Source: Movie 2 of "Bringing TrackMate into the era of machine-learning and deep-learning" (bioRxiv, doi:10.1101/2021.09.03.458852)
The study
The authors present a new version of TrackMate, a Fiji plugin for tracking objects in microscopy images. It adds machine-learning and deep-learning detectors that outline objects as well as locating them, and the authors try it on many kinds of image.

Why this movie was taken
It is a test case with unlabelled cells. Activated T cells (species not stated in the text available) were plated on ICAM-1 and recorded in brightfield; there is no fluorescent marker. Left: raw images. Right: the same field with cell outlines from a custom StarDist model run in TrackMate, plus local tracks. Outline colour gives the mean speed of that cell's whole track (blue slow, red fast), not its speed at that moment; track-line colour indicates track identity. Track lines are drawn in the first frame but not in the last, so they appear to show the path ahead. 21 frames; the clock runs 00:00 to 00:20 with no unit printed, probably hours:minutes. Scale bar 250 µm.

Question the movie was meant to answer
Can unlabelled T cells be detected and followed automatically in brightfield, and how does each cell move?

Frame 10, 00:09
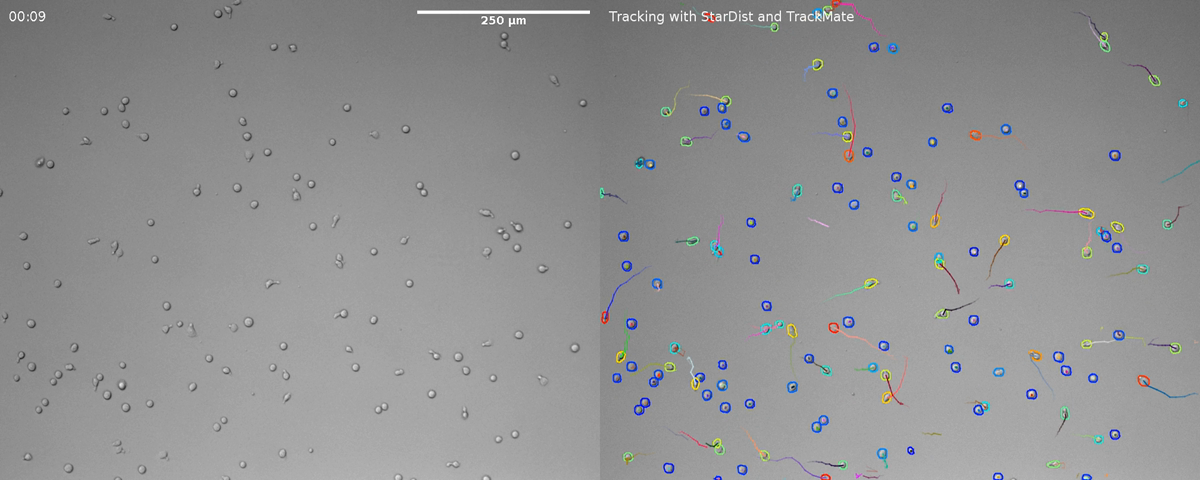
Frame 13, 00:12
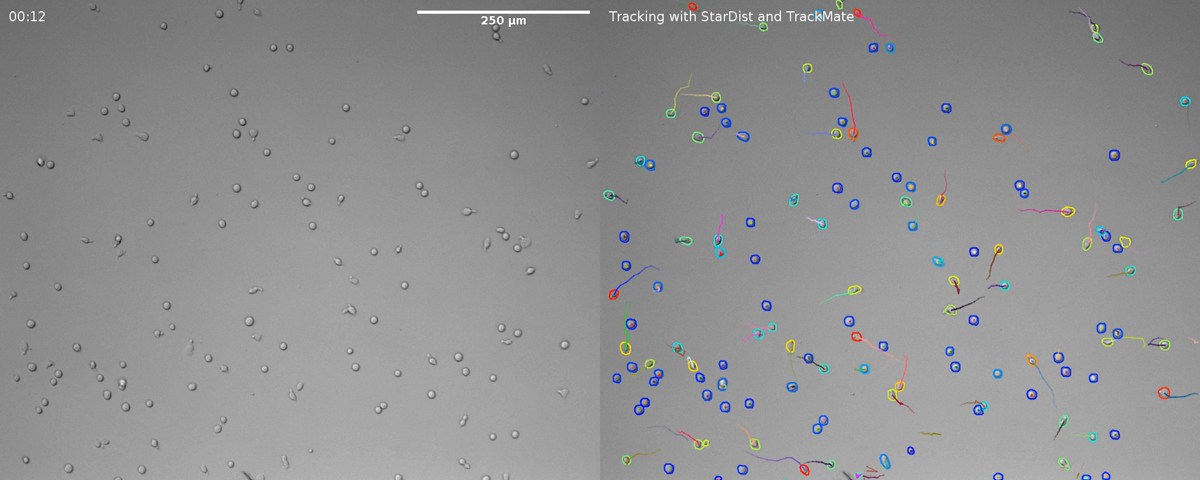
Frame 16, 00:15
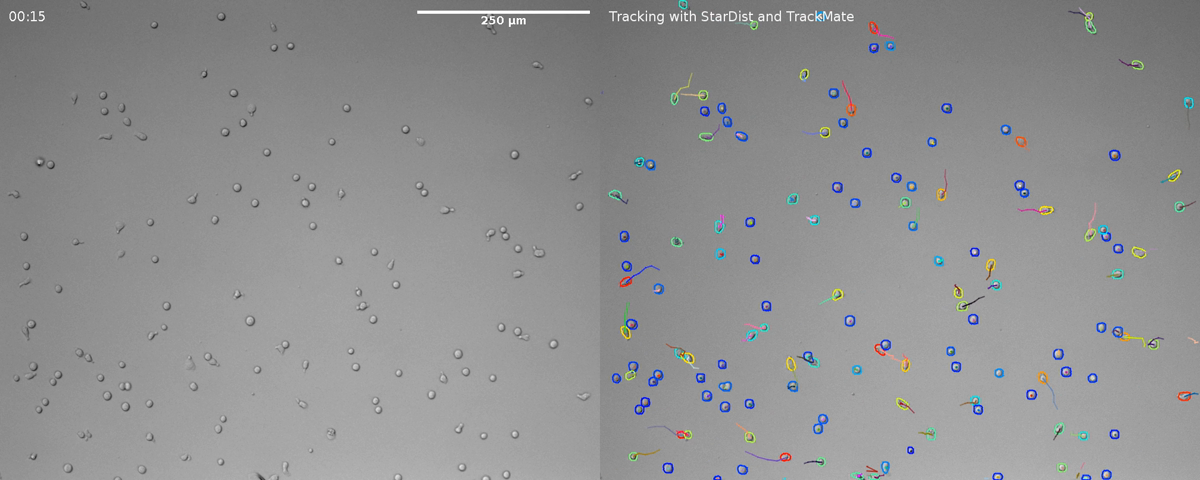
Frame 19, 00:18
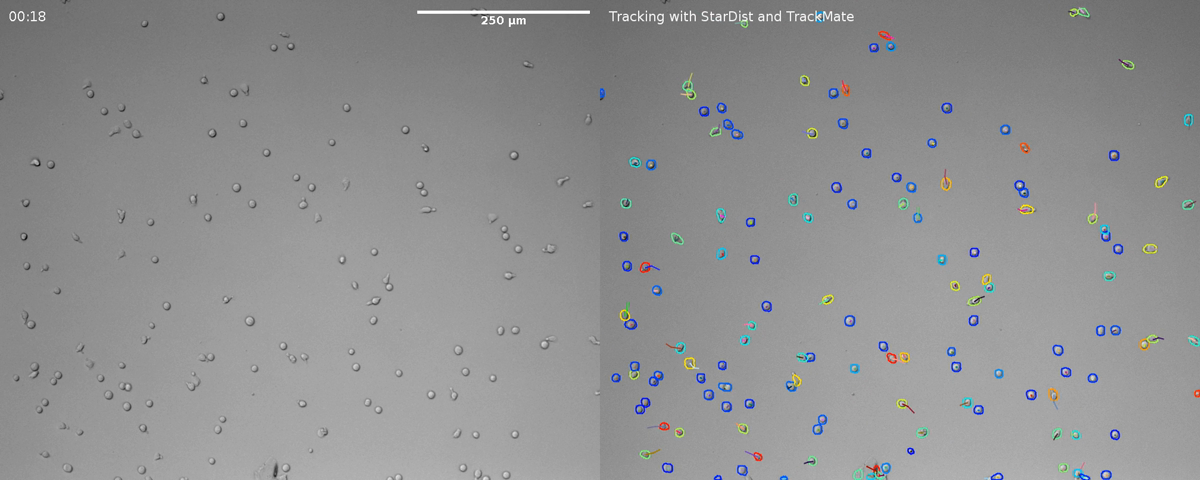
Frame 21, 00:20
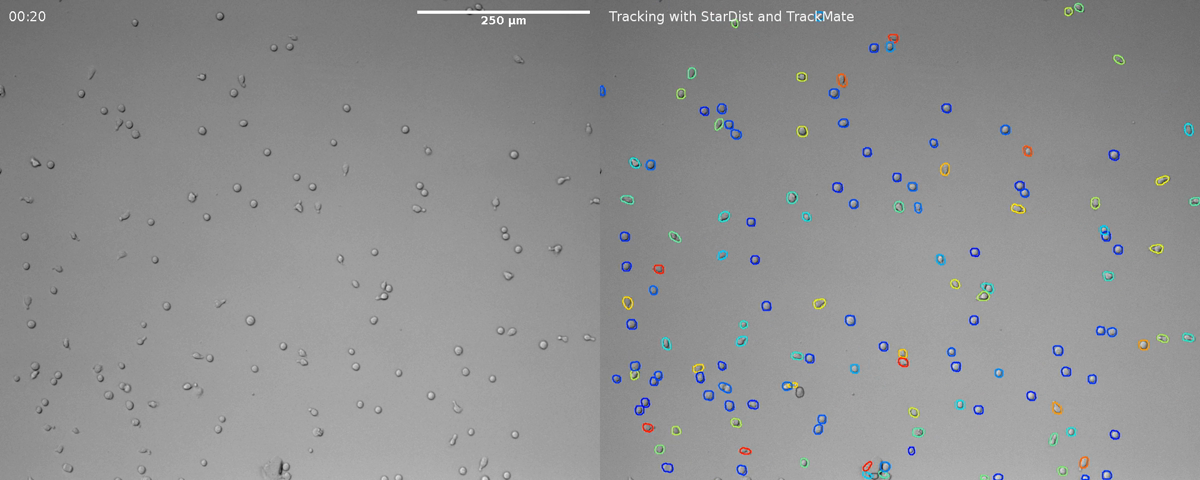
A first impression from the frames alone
One crawler passes two round cells at full speed, then brakes when it meets another crawler, which brakes too. Seen: by my estimates from the close-ups, this T cell advances about 10-16 µm per clock unit while skirting two round cells (frames 10-17). It then drops to about 3-6 µm per unit at frames 18-20 beside an elongated crawler, and the second crawler also falls from about 10 to 1-3 µm per unit. The first then moves faster again as it slides beneath the second. The notes record the sliding, not the mutual braking. Inference: the same cell acts as its own control, so braking may depend on the partner being polarised (front against front, or exposed active LFA-1/ICAM-1) rather than on an obstacle. The central pair that held together from 00:06 to 00:10 and the pair that slowed by 00:15 point the same way. Speeds near contact are vulnerable to outline errors, and there are few cases.

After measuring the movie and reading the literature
T cells slow near each other, cause unproven
Two crawling T cells really do slow as they approach each other, but they start before they visibly touch, only one of five crawler pairs we could score clearly slowed on touching, and cells also slow beside round cells or when alone, so the movie does not establish a brake that depends on the kind of neighbour.

A T cell crawling on ICAM-1 at 10-14 µm per frame passes two round cells without losing speed, drops to 6.0, 3.7 and 4.8 µm, then recovers to 12.6. A second crawler falls from about 11 to 3-4 µm over the same frames and has not recovered when the movie ends. This is seen in raw images and is not drift or outline error. If the recording is the one described earlier, frames are 30 seconds apart and the pause lasted about 90 seconds (inference).

The cause is untested. Partner polarity, LFA-1/ICAM-1 and actin cannot be examined in unlabelled brightfield, and no other movie repeats the assay. What can be tested is whether slowing follows contact and depends on the kind of neighbour.

Timing is unfavourable. Both cells are slower while their visible bodies are still 4-12 µm apart, and the first accelerates when they touch. A thin unseen lamella might bridge the gap.

I then counted encounters by hand, not blinded. Of five crawler-crawler pairs, both cells slowed in two, one cell in one, a dip preceded contact in one, and neither slowed in one. Only one of five, the central pair, paused mutually at visible contact. The pair that did not slow includes the same second crawler, a few frames earlier, at 9-12 µm per frame. The pair with the dip went on to crawl together at 6-10 µm. Of seven passes of round cells, one showed clear slowing during contact, one mild, five none; two of those five slowed just afterwards with no crawler touching. The counts lean towards the first reader, 3 of 5 against 1 of 7, but do not separate (one-sided p 0.15).

Other evidence is mixed. Isolated crawlers brake as sharply: 4 of 45 overlapping windows in three cells, two clean by eye. Within-cell speed near crawlers is 0.94-1.11 of free speed. Against this, unpaired speeds are lower near crawlers (4.6-4.8 against 5.7 µm), a few event-aligned comparisons lean the same way, and the automatic test loses merged outlines, so it is weak at true contact.

The source paper shows only mean speed and tracks. T-cell sticking through LFA-1/ICAM-1 is known; three papers on T-T contacts could not be opened. In this one field, the slowing is real and the partner-specific brake is not established. Irregular crawling, with some close-range negotiation, is the likelier account.

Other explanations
1. Brake specific to a crawling partner, as proposed (about 12%). For: 2 of 5 pairs slow mutually, 3 of 5 with any lasting slowing, against 1 of 7 round passes. Against: B passed Y unslowed five frames before; another pair kept going while touching; only 1 of 5 slowed mutually at visible contact; difference not significant. Untested: partner polarity, LFA-1/ICAM-1, actin.
2. Close-range negotiation or brief adhesion to any neighbour, depending on geometry (about 25%). For: central pair; one clear slowing on a round cell; A and two others slowed as they left a round cell. Against: 5 of 7 round passes and 1 of 5 crawler pairs show none during contact.
3. Outline error as the whole cause (about 3%). For: A merges with a round cell at f16. Against: separate outlines at f17-21, negligible drift, slowing visible by eye.
The first reader's supporting 'pair that slowed by 00:15' is one-sided: the partner went on at 4.4-9.3 µm/frame.

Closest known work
Nearest opened: PMC7670479 (passages). Same: apparently the same kind of recording, T cells tracked on ICAM-1, mean speed and straightness against VCAM-1. Differs: the passages read contain nothing on collisions.
PMC6143661 (opened in passages). Same: activated T cells stick to one another through LFA-1/ICAM-1. Differs: CD8+ clusters in tumours and culture, not crawler speed.
PMC5161303 (abstract only): colliding cells may reverse, stick or walk past; a model, not T cells.
PMC4649030 (abstract only): T-cell stop-and-go behaviour while scanning antigen-presenting cells.
PMC4466225, PMC3962671, PMC3803108 (T-T contacts): could not be opened, so prior reports of T-T slowing are not excluded.
Left as new: only the untested question whether slowing depends on the partner's type; no measurement of it was found.

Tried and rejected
Drift and repeated frames excluded. Outline error rejected as sole cause. Unpaired near/free medians leaned towards the finding but vanished within cells: crawlers 0.94-1.11; round 0.82, 1.00, 1.09, p 0.17-0.90. Event-aligned medians at 16-24 µm: crawlers 0.83-0.95 (n=2-7), round 0.84-1.15 (n=1-6), free 0.81-0.86; at 24 µm with pre-speed ≥7, 29% of 7 crawler events halved speed against 0 of 6 round and 15% free, which leans to the finding. Automatic identity swaps (B with Y; at round cells) were rechecked by hand. Hand positions at merged frames carry 1-2 px error. Not scored: the crowded cluster at upper right, a pair at the upper left, a late crawler touching a round cell and a crawler at once (about 7-8 falling to about 5), and passes not resolvable from outlines. Track 35, one of the isolated brakers, rounds up as it stops.

